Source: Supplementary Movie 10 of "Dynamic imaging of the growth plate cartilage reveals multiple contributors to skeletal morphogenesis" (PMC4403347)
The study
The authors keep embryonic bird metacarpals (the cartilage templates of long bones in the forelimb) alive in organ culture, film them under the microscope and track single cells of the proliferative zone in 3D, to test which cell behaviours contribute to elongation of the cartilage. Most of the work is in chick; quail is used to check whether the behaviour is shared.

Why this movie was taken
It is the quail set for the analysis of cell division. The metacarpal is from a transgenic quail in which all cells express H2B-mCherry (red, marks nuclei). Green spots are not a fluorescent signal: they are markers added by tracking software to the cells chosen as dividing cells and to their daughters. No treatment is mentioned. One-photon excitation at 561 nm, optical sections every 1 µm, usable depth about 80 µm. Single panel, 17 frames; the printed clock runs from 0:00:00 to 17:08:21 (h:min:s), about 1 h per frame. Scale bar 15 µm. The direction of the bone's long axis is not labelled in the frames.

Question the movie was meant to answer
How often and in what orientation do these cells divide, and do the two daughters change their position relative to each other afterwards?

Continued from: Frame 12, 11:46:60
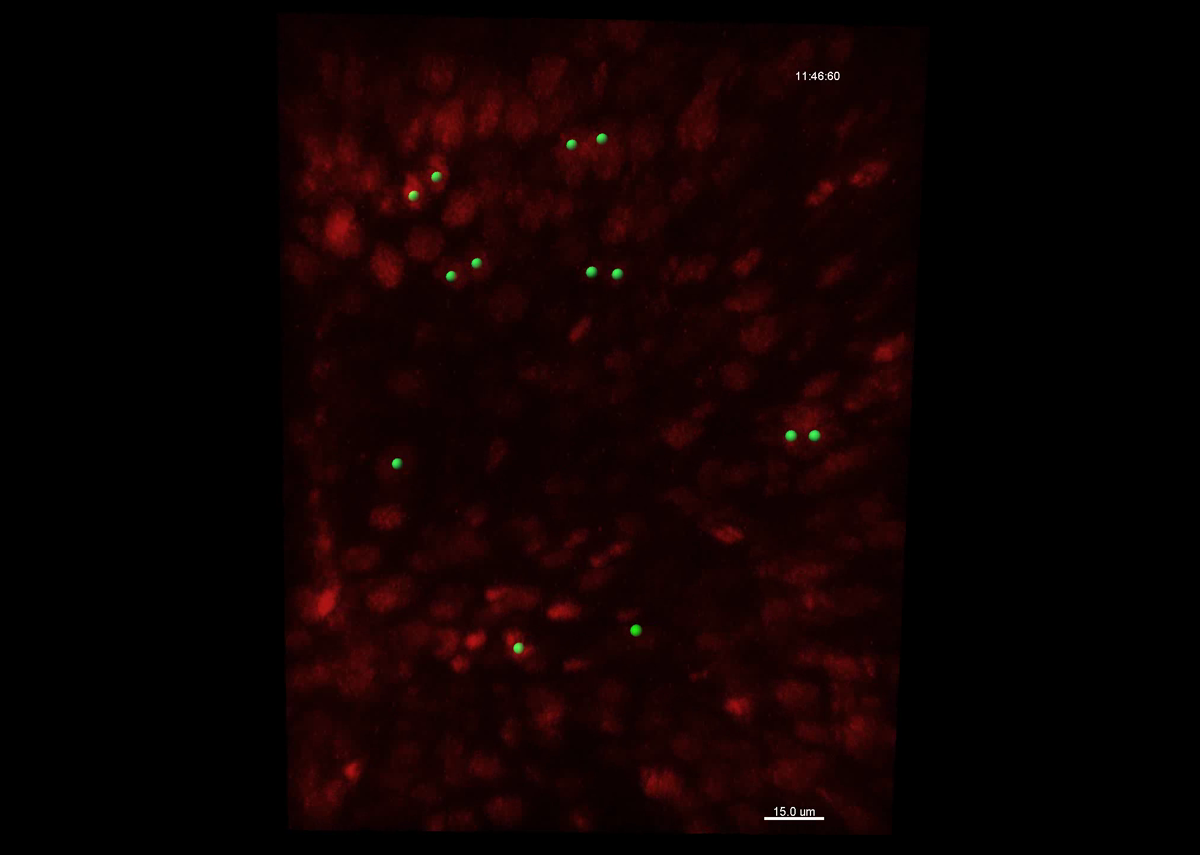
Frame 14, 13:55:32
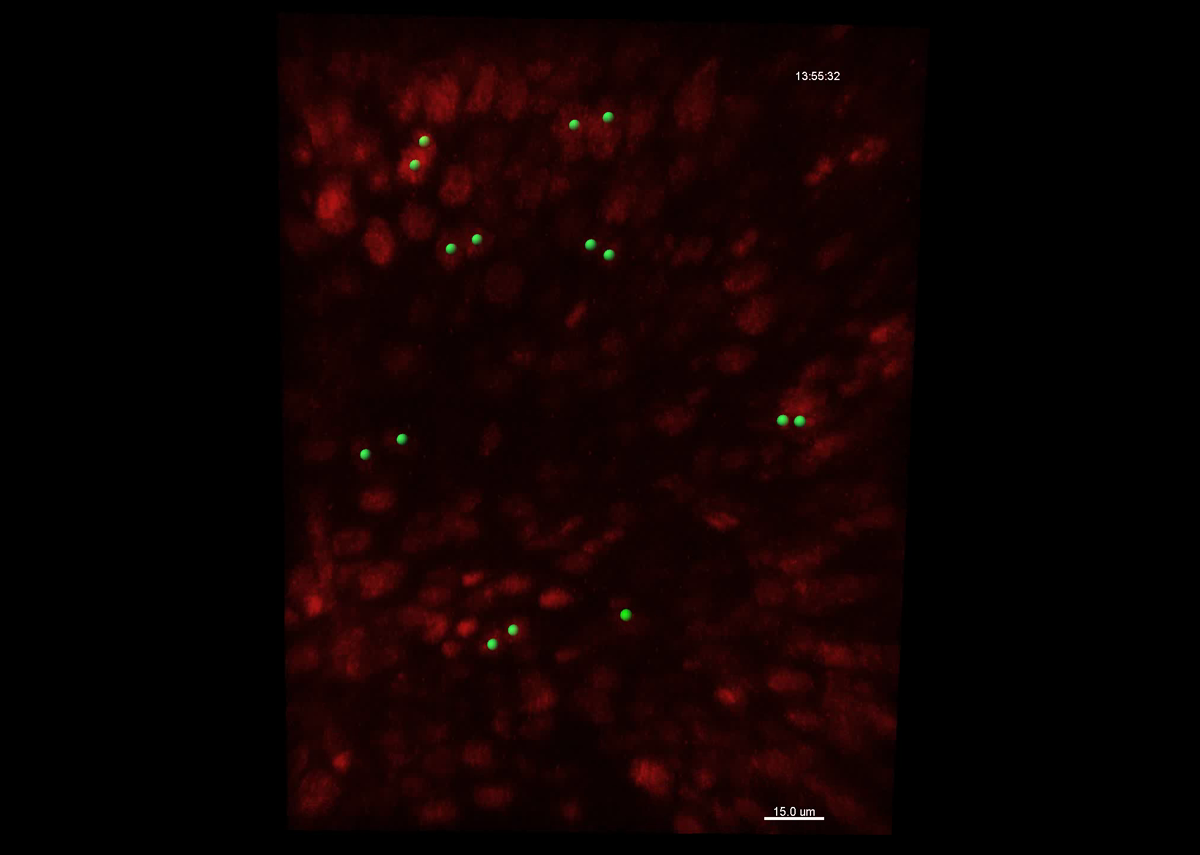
The bright sisters shift soon after mitosis, then stop. Their chromatin masses lie along a line tilted about 35–40° at 11:47 and about 55–60° by 12:51, while adjacent nuclei keep their tilts, and the reforming nuclei now touch or overlap as one steep, lobed shape. By 13:55 that shape holds at about 50–55°. The markers alone continue to nearly 70°, but the upper one has moved to the edge of its nucleus, so the further turn is probably placement. The 15–20° turn brings the sisters close to the long axis of their mother's nucleus, so they may be settling back into the mother's elongated space. In chick, adhering sisters pivot in this way when they stack [PMC5634781], but this turn is far from complete, and a depth shift could contribute.

Two more marked cells divide by 12:51, including the lower one whose chromatin had condensed, leaving one undivided. One pair's narrow chromatin masses start about 10 µm apart; the lower sisters' start about 8 µm apart and close to about 7.

One older pair turns about 30° by its markers only in the last hour, over faint nuclei, so this is less certain. Tissue drift has resumed, greater at the leading end (about 5.5 versus 3 µm over two hours), again consistent with lengthening or tilting.

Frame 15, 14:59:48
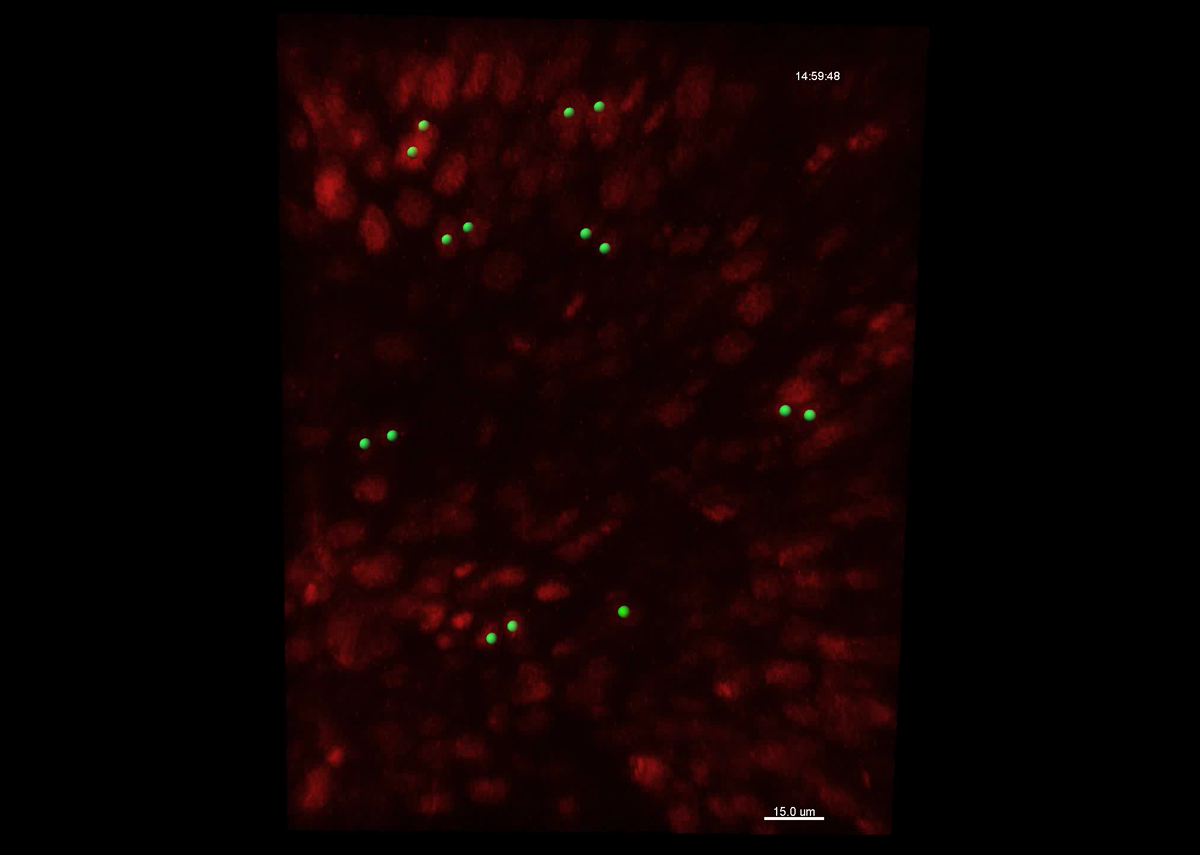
The bright sisters have not turned any further. Their lobed chromatin stays at about 50–55°, where it has been since the first hour after mitosis, even though the markers lie steeper. Unlike the wavering marker lines of earlier pairs, this visible chromatin has not swung back, which supports a small, real displacement soon after mitosis. Contact with the surrounding matrix may now be resisting further pivoting, but a few hours cannot show that rotation has finished.

The older pair tilted the opposite way to most others steepens by a further 8° or so, too little to prove continued rotation. The recently divided pair on the side opposite the aligned flank closes from about 10 to 7 µm apart since 12:51. Its chromatin masses close as much as its markers do, so the daughters are probably settling back together after anaphase as their nuclei re-form, though a shift in depth would also shorten the distance.

No new division is recorded, and the eighth cell remains single, its marker now over a rounded, dim nucleus. Tissue drift again grows toward the leading end, from about 2 to 3 µm, consistent with slow stretching or tilting.

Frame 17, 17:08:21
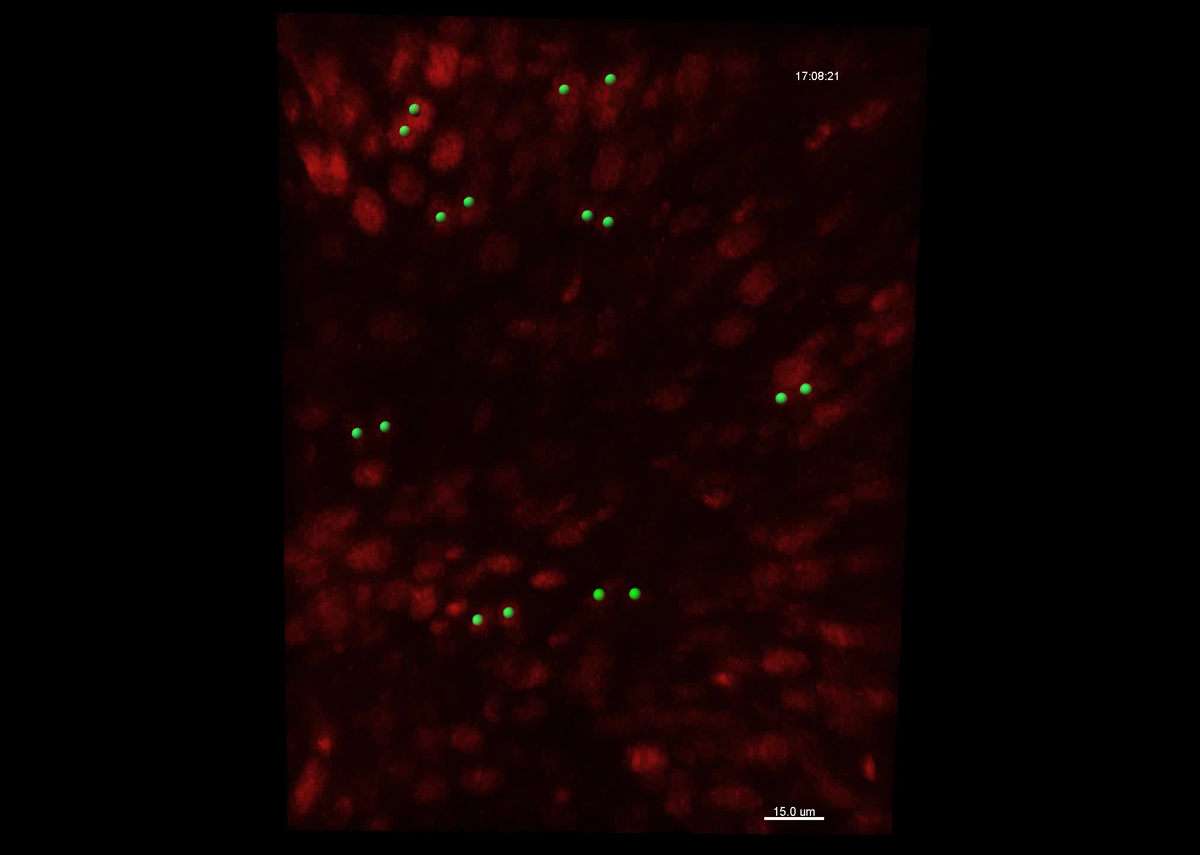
The last marked chondrocyte has divided, so all eight tracked cells have split, one by one or in close succession between about 4 and 16 h. By 16:04 its daughters are about 10–12 µm apart and nearly level, then close to 9 µm by 17:08, probably as they settle after anaphase. Faint chromatin lies under both markers, where one dim nucleus sat an hour earlier. The small nucleus first marked in this neighbourhood stays whole between them, so it was not the mother.

The bright sisters stay arrested: their markers waver, falling to about 50° at 16:04 and returning to about 65°, but their chromatin stays near 50–55°. The net turn since division is only about 15°. The oppositely tilted pair swings back about 20° in the final hour, weakening my earlier hint of rotation there. The flank sisters' markers turn about 30°, mostly by 16:04, but they reversed a similar turn before, and their chromatin is not resolved from a larger nucleus. Most pairs therefore still lie side by side; stacking is not shown within this movie.

Near the bright sisters, an unmarked oval nucleus becomes two parallel lobes, possibly a late division or overlapping cells. Drift again grows toward the leading end.

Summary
Chondrocytes in the proliferative zone lengthen the cartilage template by dividing and secreting matrix, which holds sisters close together. H2B-mCherry reports only their chromatin. For the first 4 h, all eight tracked cells stayed single. They then divided between 4:17 and 16:04, mostly one at a time, so they were not synchronised. Hourly frames missed most stages, but one cell was caught condensed into a bar at 11:47 and split by 12:51, and several pairs were caught as narrow, separated chromatin masses.

Sisters usually began side by side, about 7–12 µm apart. The bright pair was the exception: its chromatin started near 35–40°, reached about 55° within an hour and then stayed near 50–55°, while its markers overstated the turn. Other pairs swung back and forth without sustained turning. Meanwhile the tissue drifted toward one end and lengthened by about 12% along that direction, but only about 2–3% across it. From 7:30 to 9:38 the two ends moved apart in opposite directions while net drift nearly stopped, so explant movement alone does not explain the lengthening.

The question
The movie answers this partly. Frequency is not answered: all eight marked cells divided once, but they were chosen as dividers and the unmarked population was not counted. Orientation is fairly clear. The wider view of the same explant (Supplementary Movie 7) shows the shaft running close to the drift direction; against it, seven of eight pairs start within about 15° of transverse in projection and end within about 25°. The bright pair started about 30° off. This agrees with transverse division in chick [PMC5634781]. Rearrangement is barely seen: one pair turned about 15–20° in its first hour and stopped, and no pair stacked. Late dividers were followed only 1–4 h, and complete chondrocyte intercalation is reported to take more than 48 h [PMC5634781], so the movie cannot rule out slower stacking. Depth offsets are also hidden.

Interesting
1. The tissue stretches along the bone with little widening, about 17% on the side opposite the aligned flank and 11% along that flank. Tilting alone would need a swing of about 27°, moving one end some 75–80 µm in depth, the whole usable depth, so growth is likelier. Only eight tracked divisions and little sister rotation accompany it, so matrix deposition and cell enlargement may supply much of the lengthening. Moderate confidence in the stretch, low in its cause. Test: measure 3D strain with labelled membranes and new matrix.

2. The upper sisters end about 11–12 µm apart, still side by side, versus about 8 µm at 7:29. Matrix may be separating them before they can stack; in embryonic mouse growth plates too, most sister pairs rotate incompletely [PMC11509684]. Low confidence, because their spacing fluctuated and the nuclei are faint. Test: label membranes and follow pairs for 48 h.

3. The bright pair's early turn brought it back toward the long axis of its mother's nucleus, about 55–60°, from which the spindle had deviated by about 20°. Sisters may first relax into the mother's space, a step distinct from active stacking. Low confidence, from one pair. Test: image every five minutes in 3D, with N-cadherin, integrin or myosin II inhibited after division.

